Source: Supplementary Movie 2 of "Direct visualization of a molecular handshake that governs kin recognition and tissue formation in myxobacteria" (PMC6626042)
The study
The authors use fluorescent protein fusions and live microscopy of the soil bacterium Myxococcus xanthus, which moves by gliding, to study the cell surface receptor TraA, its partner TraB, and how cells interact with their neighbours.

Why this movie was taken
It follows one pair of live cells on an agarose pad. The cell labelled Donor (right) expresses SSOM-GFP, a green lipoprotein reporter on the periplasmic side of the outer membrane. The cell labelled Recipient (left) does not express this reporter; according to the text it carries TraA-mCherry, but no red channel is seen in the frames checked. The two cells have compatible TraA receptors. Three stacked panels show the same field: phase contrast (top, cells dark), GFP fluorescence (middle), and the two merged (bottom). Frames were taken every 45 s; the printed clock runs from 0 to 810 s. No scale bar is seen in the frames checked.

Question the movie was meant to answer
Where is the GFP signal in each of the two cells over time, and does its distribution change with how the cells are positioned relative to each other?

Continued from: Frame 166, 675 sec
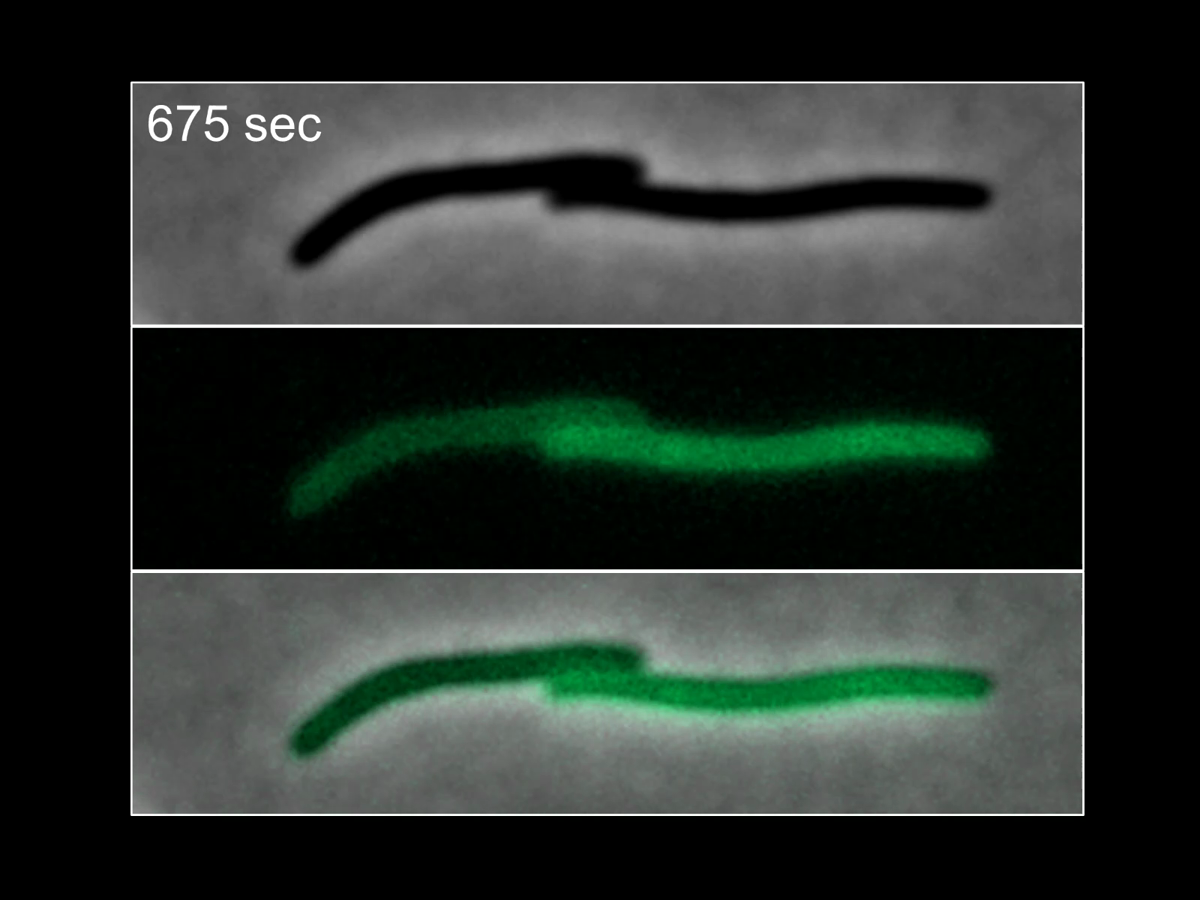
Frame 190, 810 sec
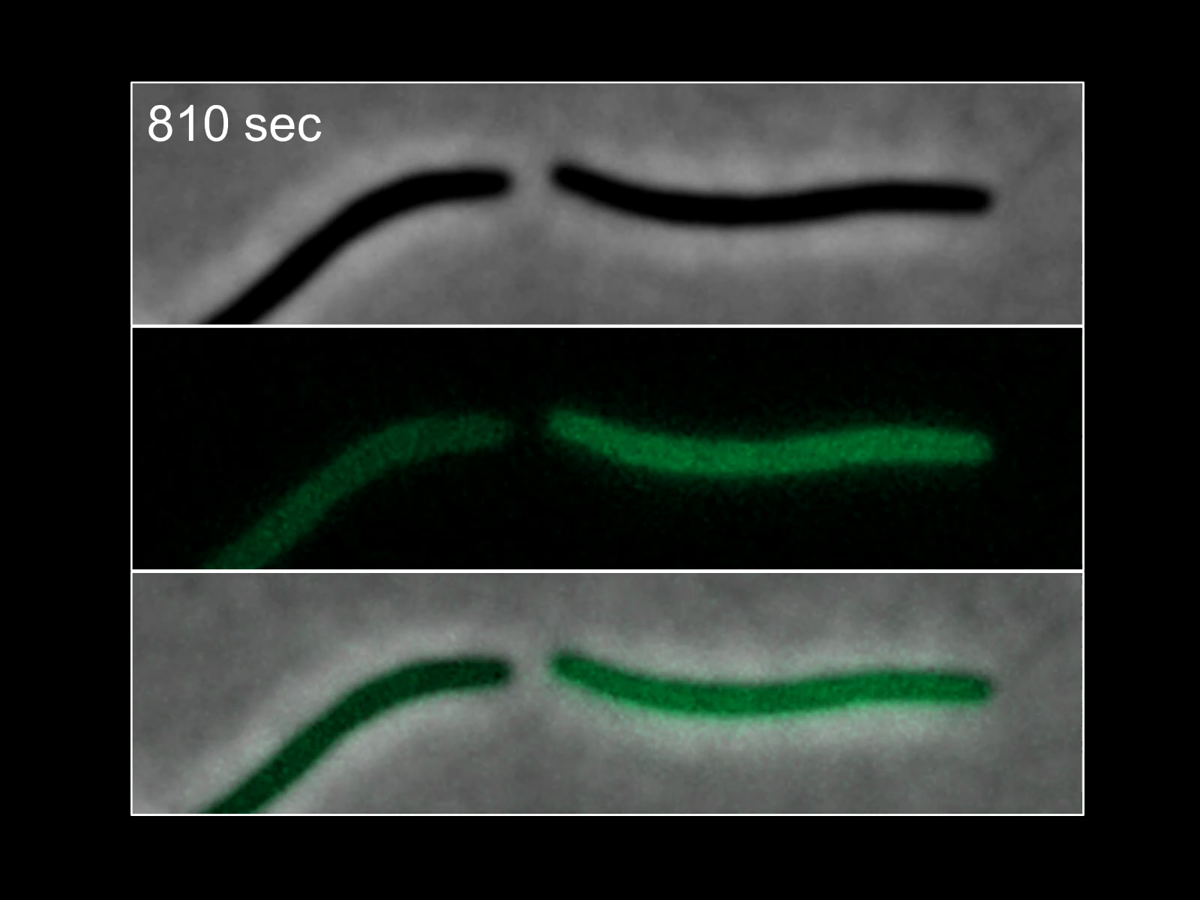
The recipient has separated fully from the donor and keeps SSOM-GFP along its whole visible length, so the lipoprotein moved into it during contact. They still overlap at the poles at 720 s, meet end to end at 765 s, and lie about a cell width apart with a dark gap at 810 s. With donor glow gone, the recipient's rear is no brighter than the rest, supporting diffusion through its outer membrane. Contact lasted roughly 10–12 min, yet the recipient is only about half as bright as the donor, so the membranes probably did not reach full equilibrium. In other work, about a third of a donor's fluorescence reached its partner after 12 min of contact (PMC3721248). Both cells dim slightly, as bleaching would produce.

The poles seem to stick before they part. At 765 s the donor's near pole has swung into line with the departing pole, and the whole donor has slid along its own axis toward the recipient by about a third of a cell width. By 810 s, with contact broken, it has slid back. The recipient's trailing pole also slows over this step. A brief adhesive pull followed by elastic release fits all three, though a short spell of donor gliding could mimic it. No SSOM-GFP cluster or visible membrane thread remains in the gap. TraA-dependent fusion remains the likely route, but testing it needs cells lacking compatible TraA.

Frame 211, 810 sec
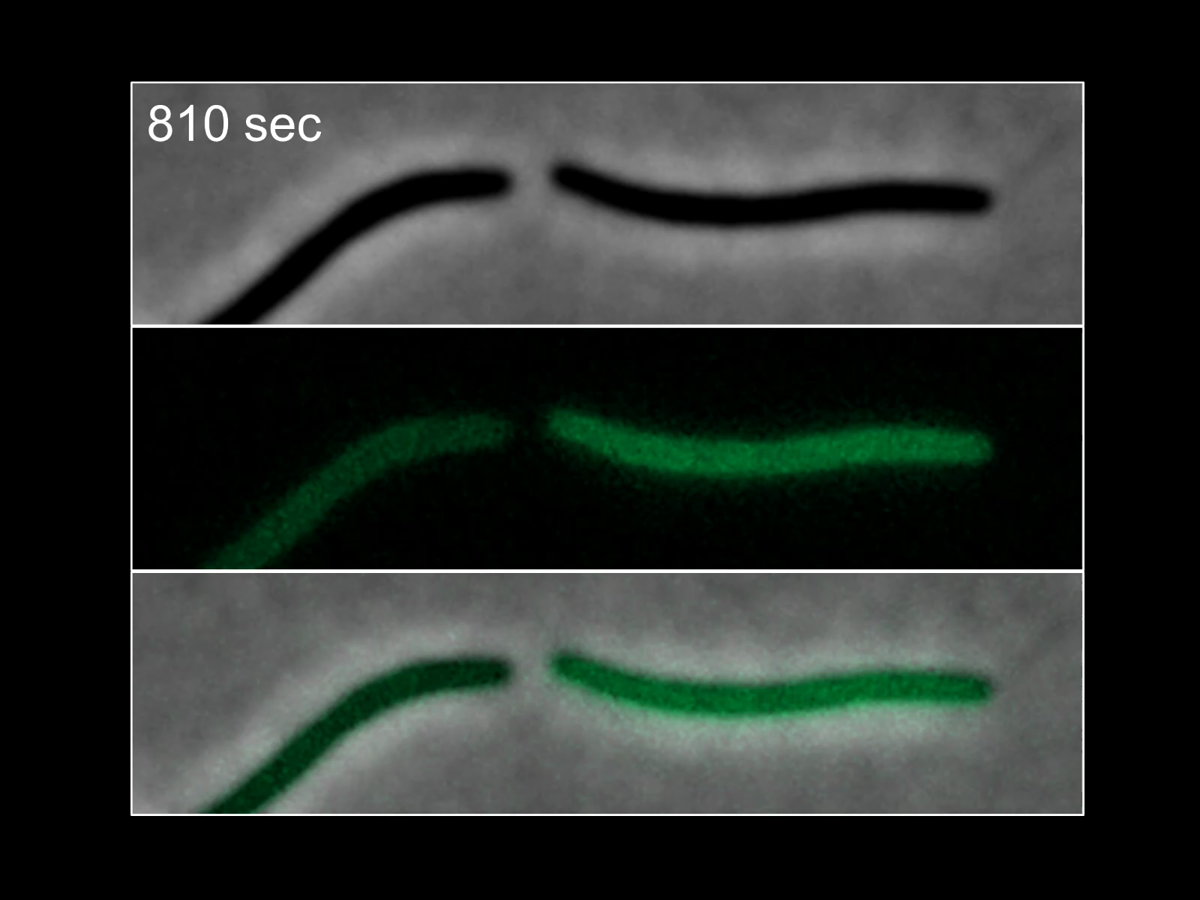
Neither cell has changed, because the clock still reads 810 s and this is the final exposure held on screen. The recipient's stillness therefore does not mean it has stopped gliding, and its steady SSOM-GFP does not show how long the acquired lipoprotein persists after separation.

The end state still answers the movie's question. The recipient, dark before contact, now carries dim SSOM-GFP along all of its visible length, including the pole that left the donor last, while the donor stays brighter and evenly labelled. Cargo therefore appeared in the recipient only after side-by-side contact, left with it, and formed no lasting cluster in either cell. That fits transfer into a fluid outer membrane, probably through TraA-dependent fusion. This pair cannot show which way TraA itself moved or clustered, since TraA-mCherry is not displayed, nor whether the recipient's own outer membrane proteins passed to the donor.

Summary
*Myxococcus xanthus* glides over surfaces and meets its neighbours side by side. From other work, matching TraA receptors, acting with TraB, let touching cells exchange outer membrane lipids and lipoproteins, probably by transient membrane fusion (PMC12045341). Here, the donor starts with SSOM-GFP throughout its envelope and the recipient shows only a faint trace, about 2% of the donor, probably autofluorescence (0 s). The recipient glides toward a nearly stationary donor, is still separate and near-dark at 90 s, and is alongside by 135 s. Signal beside the donor begins to exceed glow at about 225–270 s, is clear at 315 s and extends along the recipient by 405 s, when the cells lie nearly fully side by side. The recipient then reverses. By 495 s its free part carries the reporter at about 0.43 of the donor's brightness, and by 675 s about three-quarters of it is free, labelled at about 0.49. The cells meet pole to pole at 765 s and are separate at 810 s, leaving the recipient labelled along its visible length at about half the donor's brightness. Contact lasted roughly 10–12 min. The acquired lipoprotein probably spread by diffusion in the recipient's outer membrane.

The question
SSOM-GFP stays spread along the donor throughout, with no cluster at either the poles or the contact. The recipient has only its baseline trace before contact (0 and 90 s), clearly gains the reporter during side-by-side alignment (315–405 s), and keeps it after separation (810 s). Distribution between the cells therefore changes with contact, but distribution within the donor does not visibly follow the recipient's position. The movie answers this clearly for the reporter; 495, 675 and 810 s are strongest because donor glow cannot explain label in free parts. It answers only partly how transfer occurs: TraA is not displayed, and one compatible pair without a TraA-deficient control cannot prove TraA dependence.

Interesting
1. Clear transfer lags contact. The far part of the recipient's free rear is still at its pre-contact level at 270 s, at least 135 s after contact began, although the touching flank may already hold a little cargo. Slow diffusion is a poor explanation, because a similar reporter should spread along a cell within about a minute (PMC12045341). Fusion may need TraA to gather first: in another pair from this study, TraA-mCherry brightens at the contact over about 1–2 min. Early cargo may also simply be below detection. I am moderately sure of the lag, not its cause. Faster imaging of TraA-mCherry and SSOM-GFP together, with a brighter cargo, would test this.

2. The recipient seems to tug the donor twice. The donor ends a little over one cell width back along the retreat, mostly moved by 450 s, and at 765 s it slides about a third of a cell width toward the departing pole and springs back by 810 s. The underlying agar does not move with it. Receptor adhesion or a remaining membrane link could pull it, since such cells sometimes part with outer membrane tubes between them (PMC3721248), but nonspecific sticking or its own brief gliding could too. The displacements are fairly certain; the cause is not. Compare many reversing pairs with matched, mismatched or absent TraA, using non-gliding donors.

3. The recipient retreats almost exactly along its approach path, within about a quarter of a cell width (compare 90 with 765 and 810 s). Its body had left the bend and lain along the donor before its new leading pole turned back into that bend, so merely keeping its old body curve is unlikely. It may be following its own slime trail, as cells do in other work (PMC8651087), but one retreat could be coincidence. Staining slime and tracking many reversals would distinguish them.

